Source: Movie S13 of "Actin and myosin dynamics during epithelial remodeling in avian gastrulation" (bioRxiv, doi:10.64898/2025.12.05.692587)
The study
The authors made transgenic Japanese quail lines that report actin and myosin, and use them to film how epithelial cells of the epiblast change shape, rearrange and leave the sheet in living embryos cultured outside the egg at 38.5 °C.

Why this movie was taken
It compares embryos with and without Q-VD-OPh, a pan-caspase inhibitor used to block apoptosis. Left column: control (probably the DMSO vehicle); right column: Q-VD-OPh. Top row: anterior epiblast; bottom row: primitive streak. Magenta should be Myosin-tdTomato (myosin regulatory light chain) and green LifeAct-mNeonGreen (F-actin), as in the paper's other movies; white is where both are bright. The embryos are probably at about stage HH 3, but the full legend was not available, so stage, dose and exact colours are inferred. Yellow arrowheads point to cells of interest. The printed clock (hour:min:sec) runs from 00:00:00 to 01:13:09. Scale bar 10 µm.

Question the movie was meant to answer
Does inhibiting caspases change how cells behave and leave the epithelium, in the anterior epiblast and at the primitive streak?

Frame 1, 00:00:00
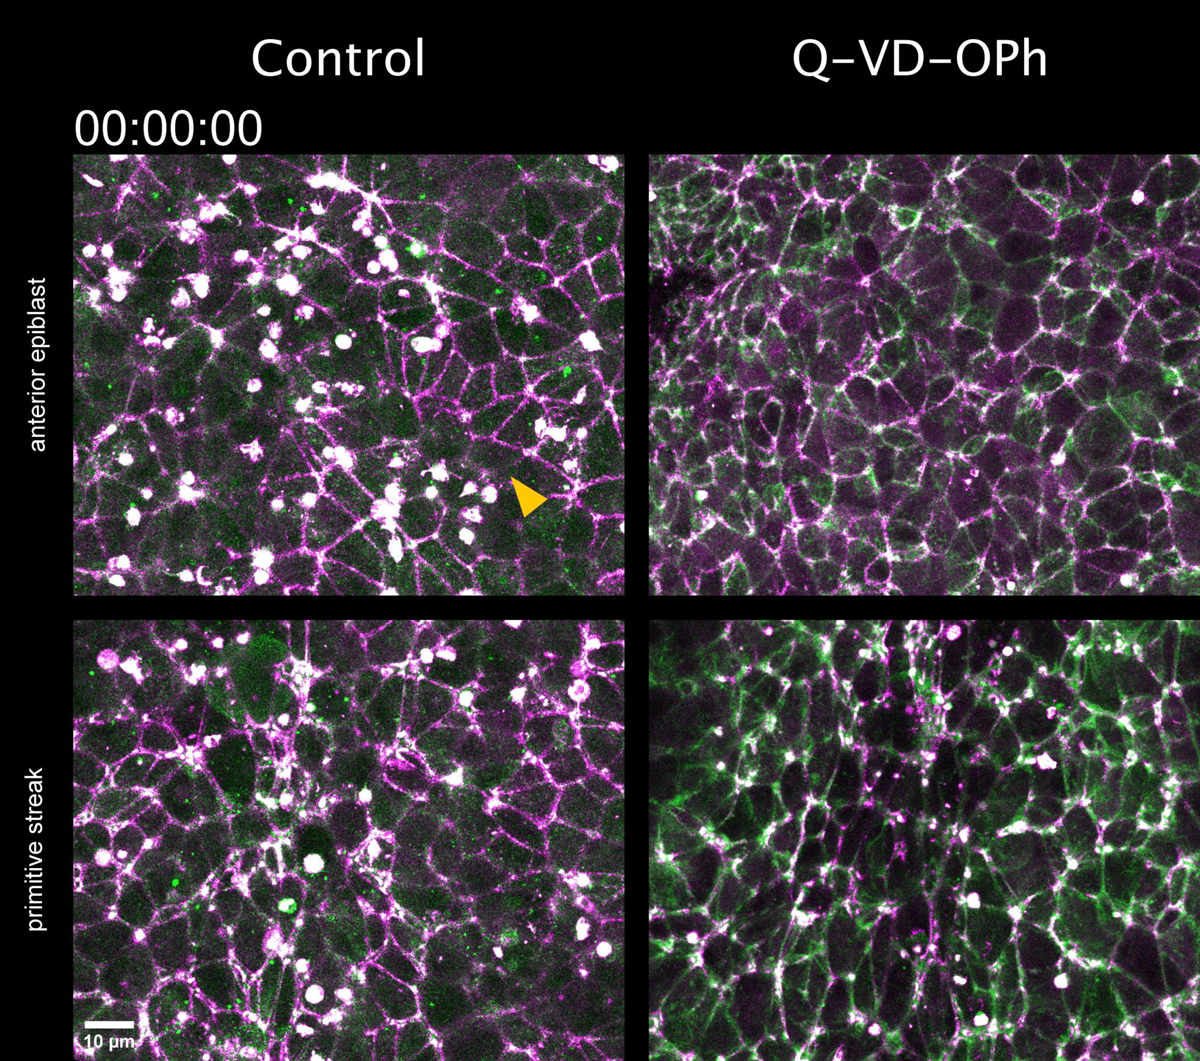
The epiblast is a one-cell-thick epithelium whose cells are held together by an apical belt of F-actin and myosin II, reported here by LifeAct and tagged myosin light chain. Pulling on that belt lets cells shrink their apices, exchange neighbours or round up to divide. Cells leave in two main ways: at the primitive streak they constrict apically and ingress to form mesoderm and endoderm, while elsewhere dying cells can be squeezed out by their neighbours. Caspases drive apoptosis, so Q-VD-OPh tests which departures depend on them.

At the start, both reporters concentrate along junctions and at vertices in all four tissues. The treated anterior sheet has one dark recess at its margin, bordered by narrow, crowded cells; this could be a pit or fold out of focus rather than a hole. Along the streak midline in both embryos, some cells are narrow and elongated, and actomyosin gathers in dense knots and lines around small apices, as expected where cells constrict and ingress, though a still frame cannot show that.

The control anterior epiblast holds roughly 70 compact, round bodies rich in both reporters, probably apoptotic remains or extruded cells; its treated counterpart has about five. The inhibitor has therefore probably already acted, although embryos may differ. At the streak such bodies persist under Q-VD-OPh, so some may be blebs or constricted apices rather than apoptotic remains. The arrowed control cell still looks unremarkable.

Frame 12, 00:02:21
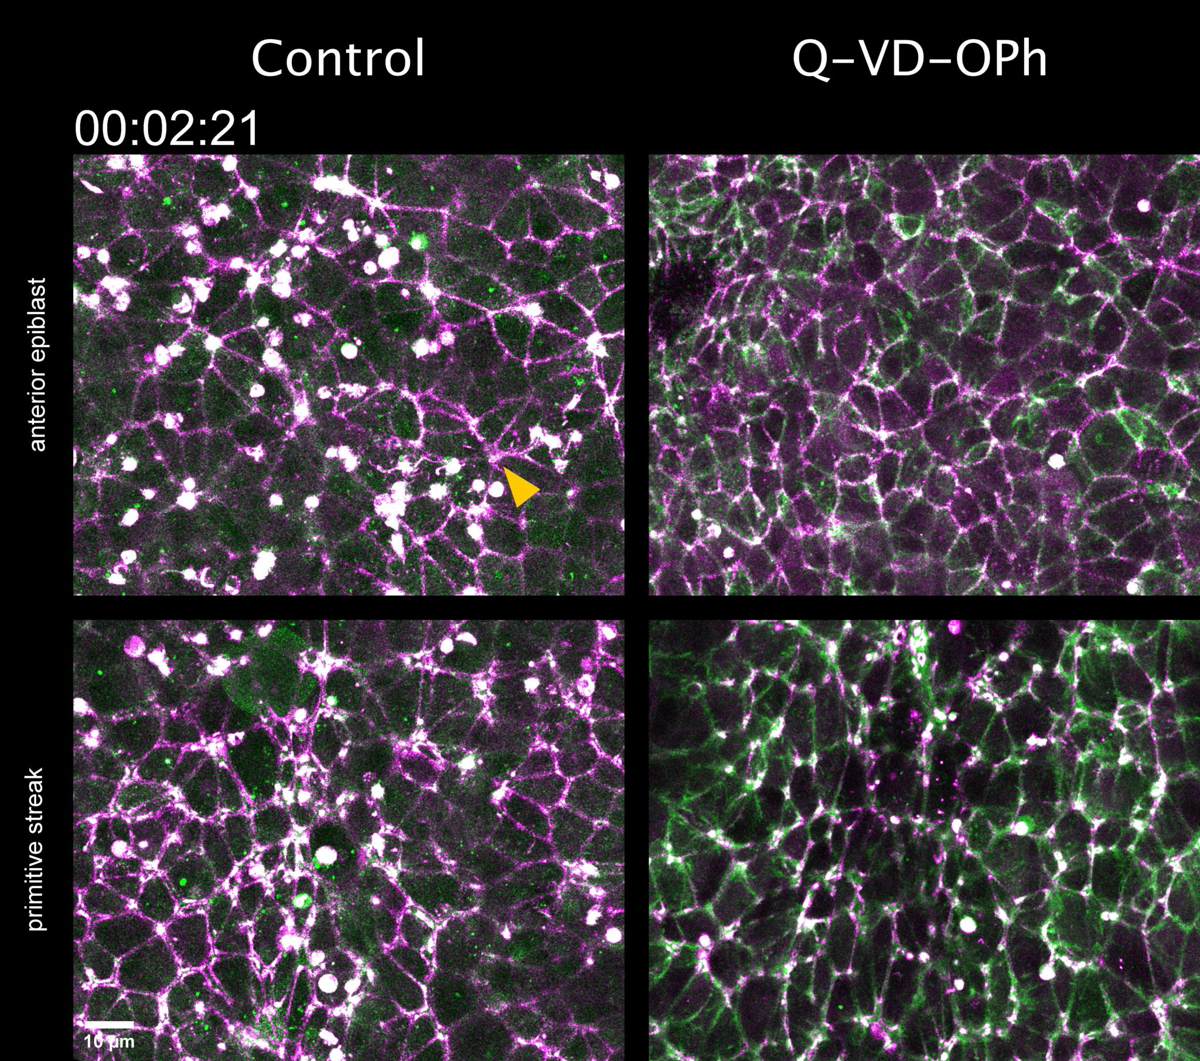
Near the arrowed control cell, actomyosin junctions now converge on a vertex where the borders were faint two minutes ago. This could be the start of contraction at a shrinking apex, but junctions have also sharpened or faded across whole patches of this sheet, so a small focal shift could explain much of it. I see no departure yet.

The round bodies in the control anterior epiblast mostly persist and are carried a few micrometres. A few trail thin, curved, actomyosin-rich threads, perhaps tethers or retraction fibres left as fragments separated from cells. The treated anterior sheet stays nearly free of bodies, so the contrast is not a single-frame accident.

At the streak, actomyosin knots persist along the midline in both embryos. Under Q-VD-OPh, small LifeAct-rich rings and a cluster of tiny vesicle-like bodies have become prominent near the upper midline. They may be constricting apices or blebs, suggesting that apical activity there continues with caspases inhibited; completed ingression is not yet shown.

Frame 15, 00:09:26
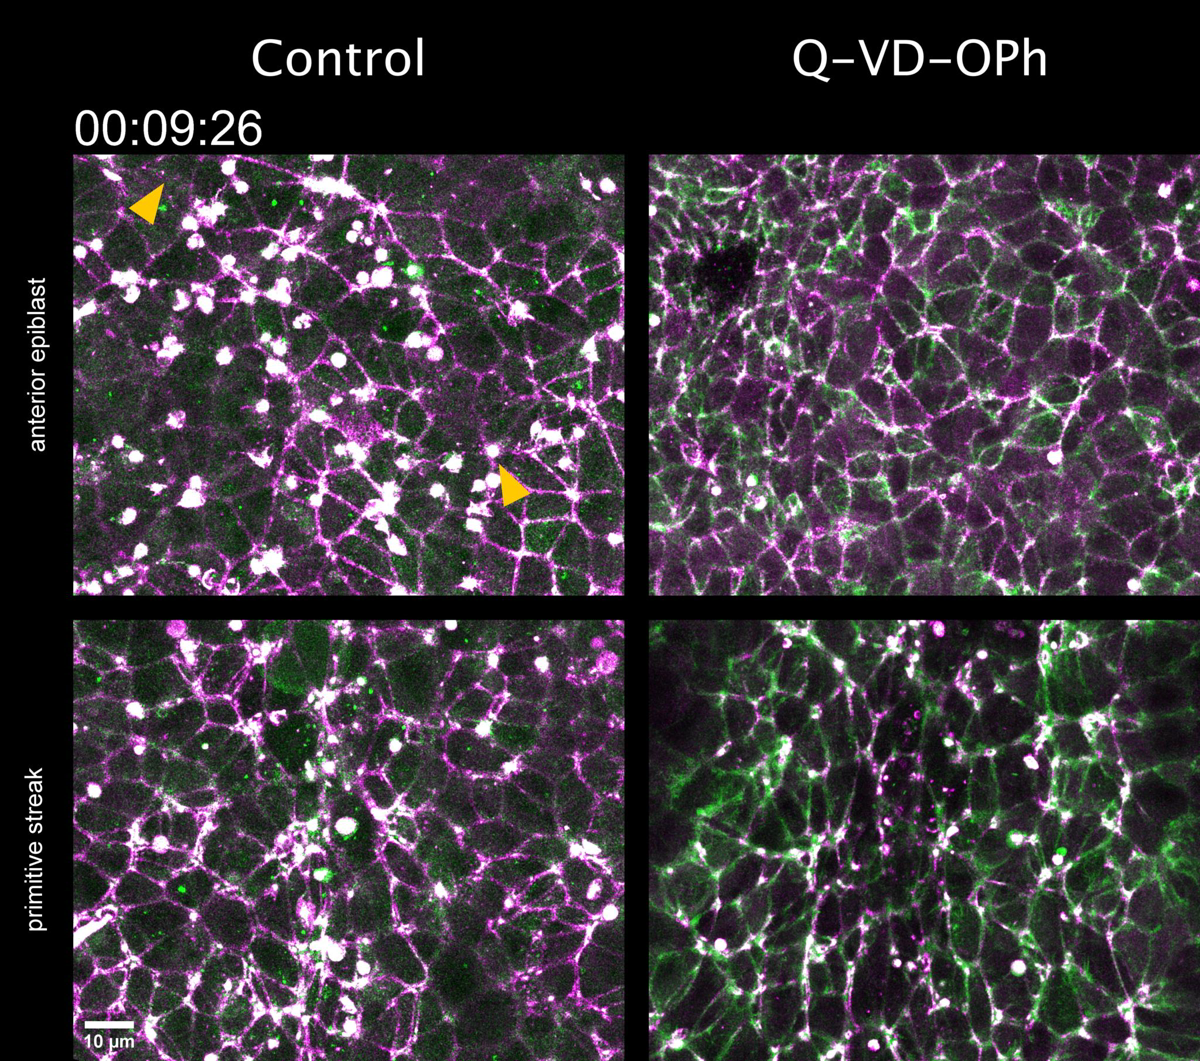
The arrowed site in the control anterior epiblast has gathered actomyosin step by step. Junctions converged on a bright spot that strengthened for about five minutes into a star-like focus, and a compact round body rich in both reporters now sits there. This fits a cell closing its apex and being squeezed from the sheet, probably by myosin pulling in its own belt and those of its neighbours. My earlier focal-shift explanation now looks weaker, although a drifting fragment could also give this view. A second control cell is newly marked, with faint borders and no clear contraction.

The treated anterior sheet stays cohesive and nearly free of bodies, and I see no comparable focus.

At both streaks, midline contractile structures keep remodelling. In controls the knot chain has broken up and regrouped. Under Q-VD-OPh the LifeAct-rich rings have dispersed within minutes, while small myosin-rich rings and puncta persist between long junction rows. Apical activity therefore continues without normal caspase function, but I cannot follow any cell through ingression yet.

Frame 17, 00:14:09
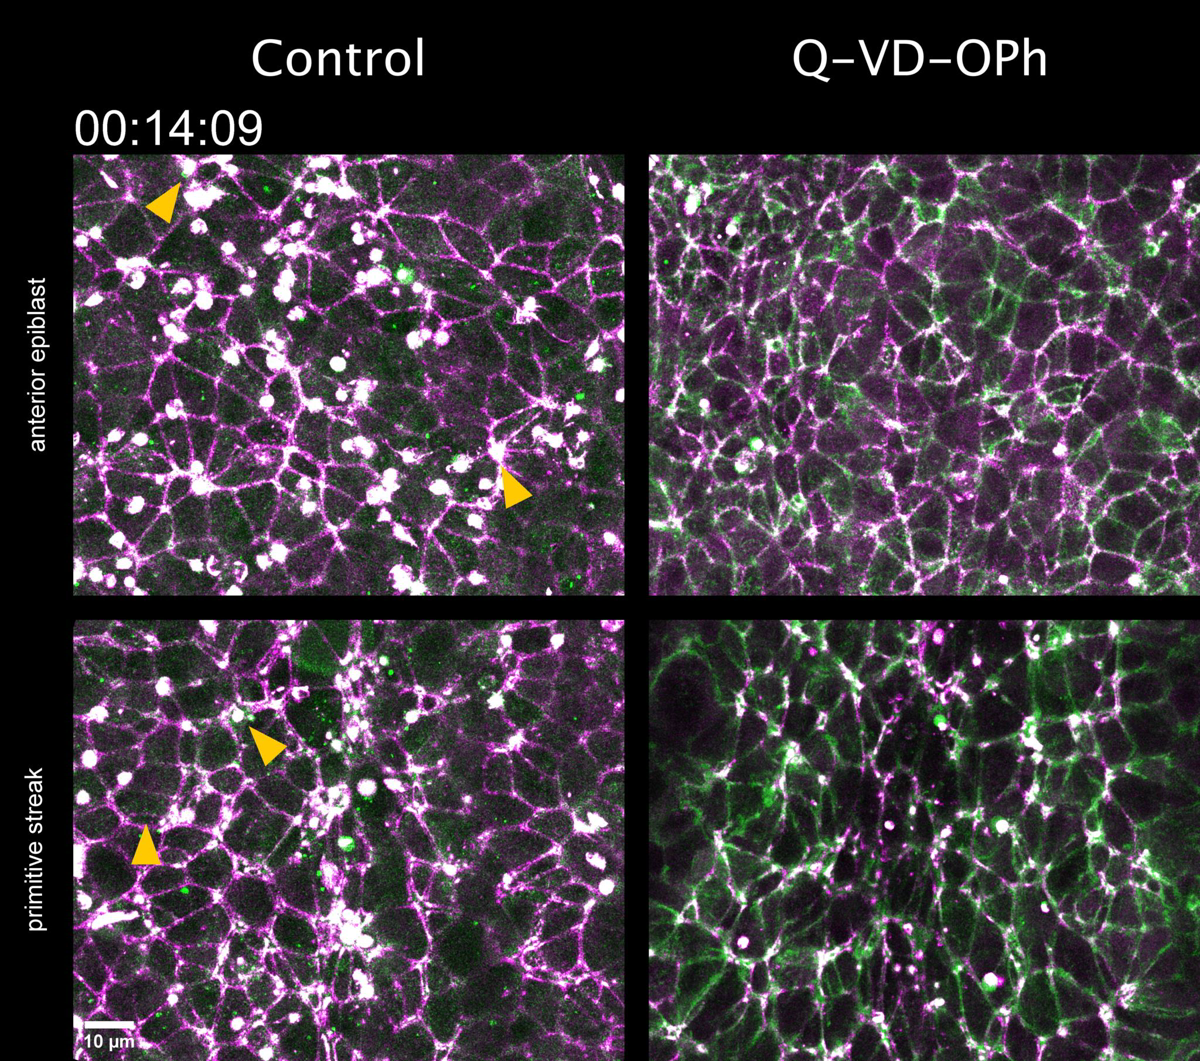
In the control anterior epiblast, the first arrowed cell appears to have nearly closed its apex. Junctions still radiate from a dense actomyosin focus that formed by 00:04:43 and has therefore lasted more than nine minutes, as when neighbours draw together around a departing cell. That persistence argues against the drifting fragment I considered earlier. The second arrowed site has gone from faint borders to a compact body rich in both reporters with a LifeAct-rich edge, which could be an early extrusion, although a cluster of older bodies lies beside it. A similar rosette appears among nearby unmarked cells.

Two control cells beside the streak are newly marked. At one, a lone LifeAct-rich speck is joined by a cluster of bright actomyosin puncta, perhaps a cell beginning to break up or constrict. Surrounding junctions dimmed and then sharpened together, so focus contributes. The other cell shows nothing distinct yet.

Under Q-VD-OPh, ordinary cell outlines now cover the dark recess at the margin of the anterior sheet, which was still about 15 µm wide five minutes ago. The sheet either closed over a small gap or, as likely, a pit rose into focus. It remains cohesive with few bodies. The treated streak keeps small myosin-rich puncta between elongated junction rows, but I still see no completed ingression.

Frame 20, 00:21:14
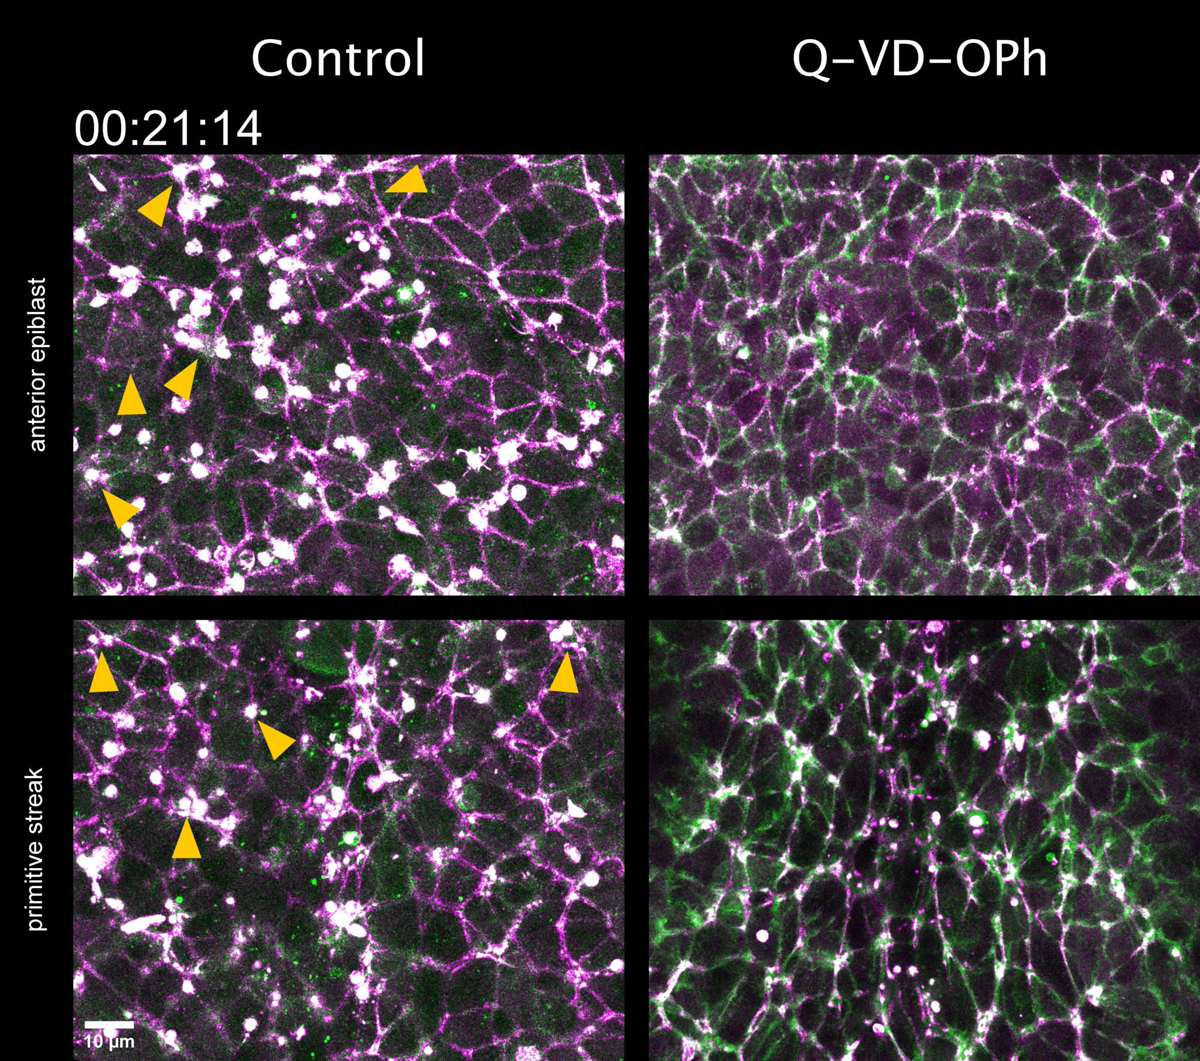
Control cells beside the streak now appear to be collapsing into dense, lobed bodies, over about five minutes. At the arrowed site that looked unremarkable before, actomyosin first gathered as scattered puncta, then as a jagged focus, and is now several rounded lobes. At a newly marked site across the midline, faint borders gave way within about two minutes to a bright body beside one that was already there. Such a sequence fits apoptosis: in other cells, caspase cleavage of ROCK1 is required for the forceful contraction and blebbing of dying cells [PMC8087448]. The cell I thought was breaking up has instead resolved into one compact body with its LifeAct speck, although junctions there have dimmed, partly through focus.

In the control anterior epiblast, a newly marked faint site likewise formed a star-like focus, then a compact body. A dense body remains where the first arrowed cell closed.

Under Q-VD-OPh, the anterior sheet stays cohesive without comparable collapses, while myosin-rich puncta persist along the streak midline. At both streaks the flanking epithelium has been flowing toward the midline from each side since the start, shrinking its transverse spacing by about a quarter in the control and a third or more under Q-VD-OPh. Convergence that feeds the streak therefore does not depend on normal caspase activity, while anterior collapse appears to. I have not followed a cell through ingression.

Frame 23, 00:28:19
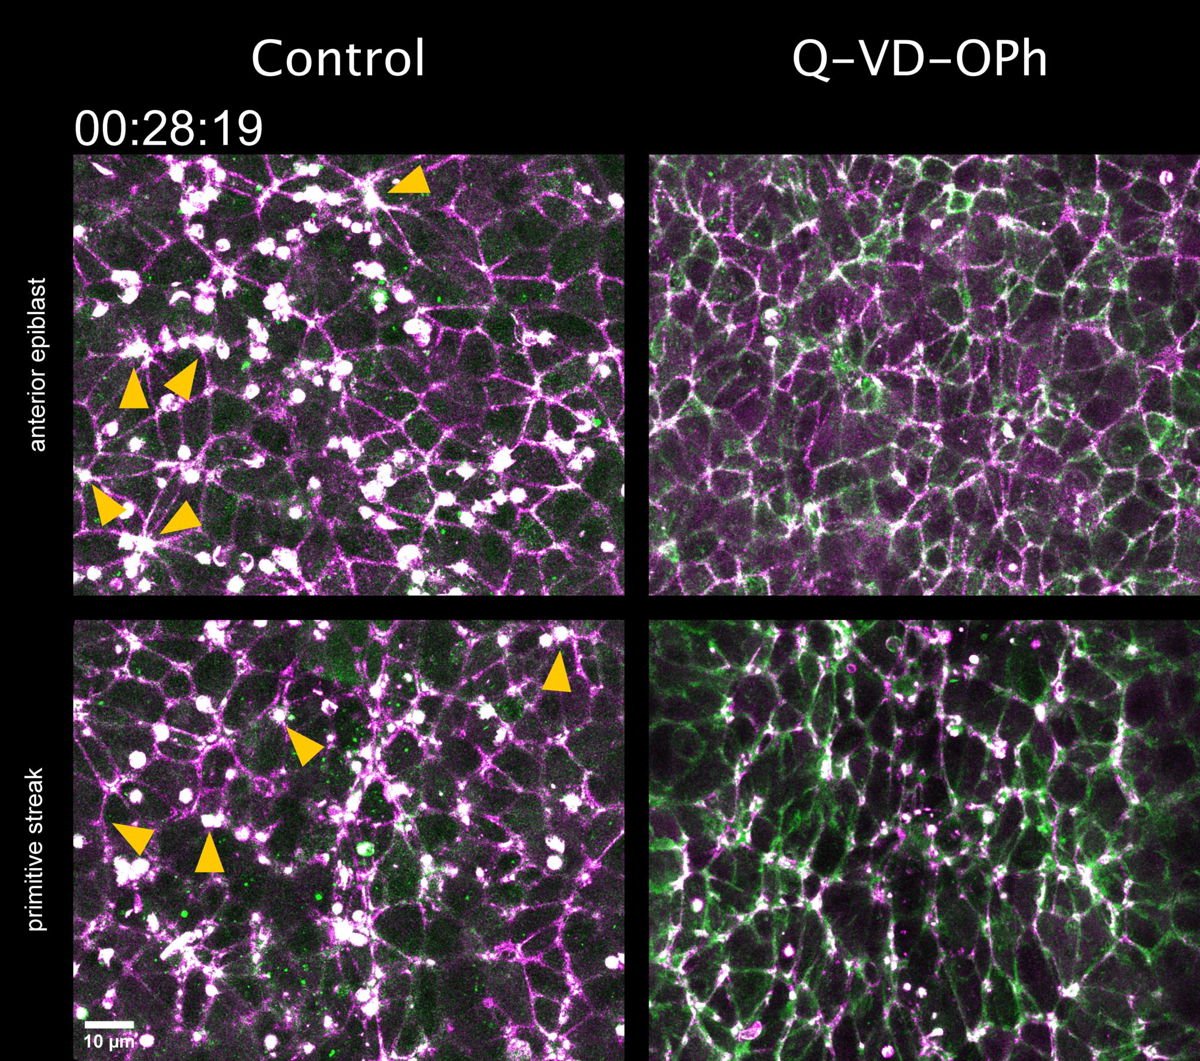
Control anterior cells are closing their apices quickly and pulling the surrounding sheet inward. The clearest is a newly marked cell: its borders were faint, then its small apex filled with a LifeAct-rich haze, and within about two more minutes it collapsed into a dense actomyosin focus. Long, straight junctions now radiate from it, suggesting tension transmitted to neighbours. Actomyosin probably contracts across the apex as well as around its rim. A second site gathered a similar focus over about seven minutes, and a third formed a compact focus within about two minutes that has persisted.

Beside the control streak, the lobed cell spread into a jagged cluster and then left a few compact bodies among sharper junctions, consistent with fragmentation followed by neighbours closing in. The LifeAct-speckled body persists, so debris is not cleared quickly. The newest marked cell still has an open apex.

Under Q-VD-OPh, the anterior sheet shows changing LifeAct-rich outlines but no comparable collapse. Its streak keeps remodelling, so actomyosin remains active; ingression is still unproven.

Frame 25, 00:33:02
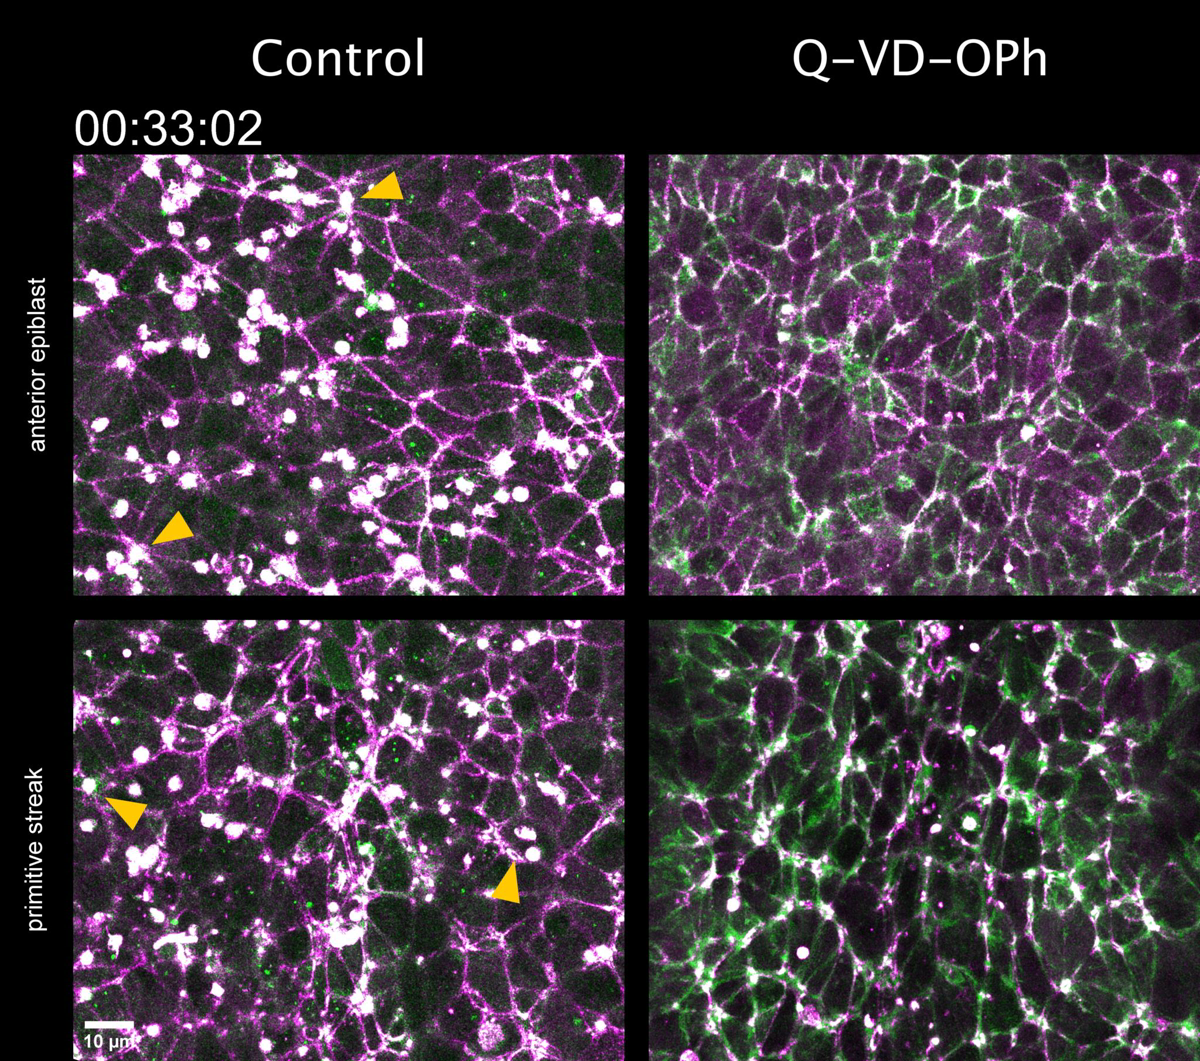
Control anterior cells that have closed their apices now hold as compact bodies. At the lower arrowed cell, the star-like focus lasted over two minutes and has since tightened into one dense spot; the rounded bodies next to it were already there before this cell collapsed, so they are older debris rather than its fragments. Its radiating junctions have faded, but focus has dimmed that whole corner, so I cannot call it released tension. The upper arrowed cell still anchors long, straight junctions on a compact focus, so neighbours are probably still pulling there.

Beside the control streak, the cell whose apex was still open formed a jagged actomyosin focus within about two minutes, then a compact body with a LifeAct-rich edge. At the midline, scattered knots have thickened into a denser, branched actomyosin band, consistent with collective apical constriction.

Under Q-VD-OPh, the anterior sheet stays cohesive. Its few compact bodies are no more numerous than at the start, so they are probably old debris or occasional escapes from inhibition rather than a new wave of death. Streak cells keep bright, remodelling junctions; completed ingression is still not shown.

